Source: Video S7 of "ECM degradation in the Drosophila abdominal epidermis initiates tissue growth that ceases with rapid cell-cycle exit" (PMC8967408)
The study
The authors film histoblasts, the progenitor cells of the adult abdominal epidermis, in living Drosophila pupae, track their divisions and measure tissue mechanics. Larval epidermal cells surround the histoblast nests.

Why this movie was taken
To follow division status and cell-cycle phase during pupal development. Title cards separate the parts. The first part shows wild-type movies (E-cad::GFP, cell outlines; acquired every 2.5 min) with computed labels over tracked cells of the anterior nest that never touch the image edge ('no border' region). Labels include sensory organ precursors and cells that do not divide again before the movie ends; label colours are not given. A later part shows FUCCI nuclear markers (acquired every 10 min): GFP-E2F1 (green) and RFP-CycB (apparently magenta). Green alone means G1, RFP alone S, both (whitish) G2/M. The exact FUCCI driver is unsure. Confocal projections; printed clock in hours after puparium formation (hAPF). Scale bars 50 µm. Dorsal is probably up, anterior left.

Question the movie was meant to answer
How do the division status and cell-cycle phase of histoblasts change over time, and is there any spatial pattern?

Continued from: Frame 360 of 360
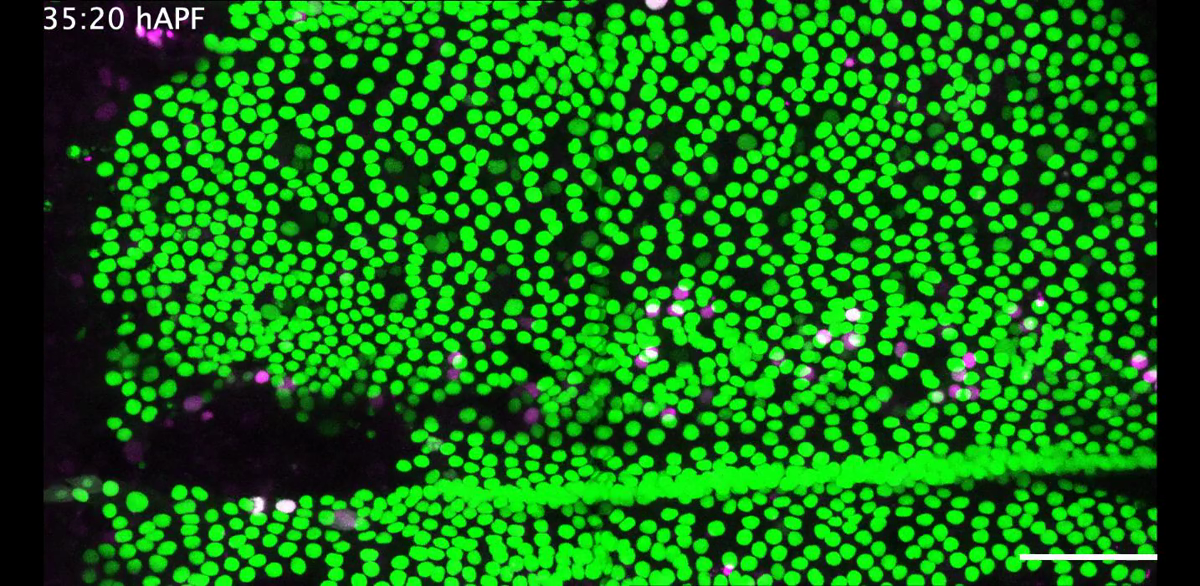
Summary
Histoblasts replace the larval epidermis by dividing and spreading, then leave the cell cycle to form adult abdominal epidermis. In the FUCCI pupa at 16:00 hAPF, most bright nuclei are in G2/M and G1 nuclei are scarce. The two nests meet by 17:10, and by 22:40 many more cells are in G1, suggesting that the cycle has slowed. In the four wild-type pupae nearly all tracked cells still have divisions ahead at 21 hAPF, and SOPs are labelled progressively from posterior to anterior until about 24:45. Arrested cells appear piecemeal, rise steeply after about 26:30, and reach about 73-85% of the labelled area by 29:55 and nearly all by 32:50. FUCCI nuclei follow a similar schedule: GFP-only nuclei are about 30% of those classified at 24:20, 60% at 27:10, 82% at 29:30 and 98% at 35:20, apart from late margin cells and probable bristle lineages. From other work, APC/C destroys CycB at mitotic exit; sustained GFP-E2F1 without CycB fits a G1 stop after a last mitosis. The nests keep spreading as divisions dwindle, probably through cell enlargement and rearrangement, but a larval gap remains.

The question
The movie answers the timing clearly and the spatial pattern partly. Most histoblasts stop dividing between about 26:30 and 30 hAPF in all four pupae (frames 137-172), with stragglers until about 32:50 (193). The FUCCI population goes from G2-rich (244) through mixed phases (284) to stable G1 (325-360). Exit is patchy with regional bias, not a clean wave: in the wild-type pupae it begins among posterior SOPs and at the anterior margin, often earlier ventrally, while cells just anterior to the SOPs lag (137, 158). The FUCCI pupa does not show the same dorsoventral bias: G1 accumulates first toward the dorsal arms and last at the ventral end and along the larval gap (307-337). That may reflect different regions or animals, or G1 pauses before another division. The limits are that the arrest label is retrospective, FUCCI shows one pupa without tracked nuclei, and tissue slides dorsally out of its field.

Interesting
1. Isolated RFP-bearing nuclei keep cycling inside the G1 sheet; at 35:20 some RFP-only nuclei touch double-positive ones. These may be SOP daughters on different cycle schedules; abdominal SOPs are known to begin dividing at about 27-28 hAPF (PMC2409322). I am fairly confident that they are bristle lineages, less so about sister timing. Imaging FUCCI with neuralized or Cut would test both.

2. Leading cells of the dorsal arms wait in G2 for over an hour, then some pass through G1 in 20-40 minutes, while many cells behind them stay in G1. Spreading at the margin, or signals from larval cells, could delay mitosis. My confidence is moderate, since nuclei were not tracked. Tracking them after ablating neighbouring larval cells, or after altering String/Cdc25, would test this.

3. G1 nuclei become densely packed in a narrow stripe between the main sheet and the tissue posterior to it, clear by 31:30 and sharper by 35:20. This could mark a compartment or segment boundary, or a fold that overlaps nuclei in projection. My confidence is low. Optical cross-sections with an Engrailed reporter, and laser cuts to measure junctional tension, would separate these.

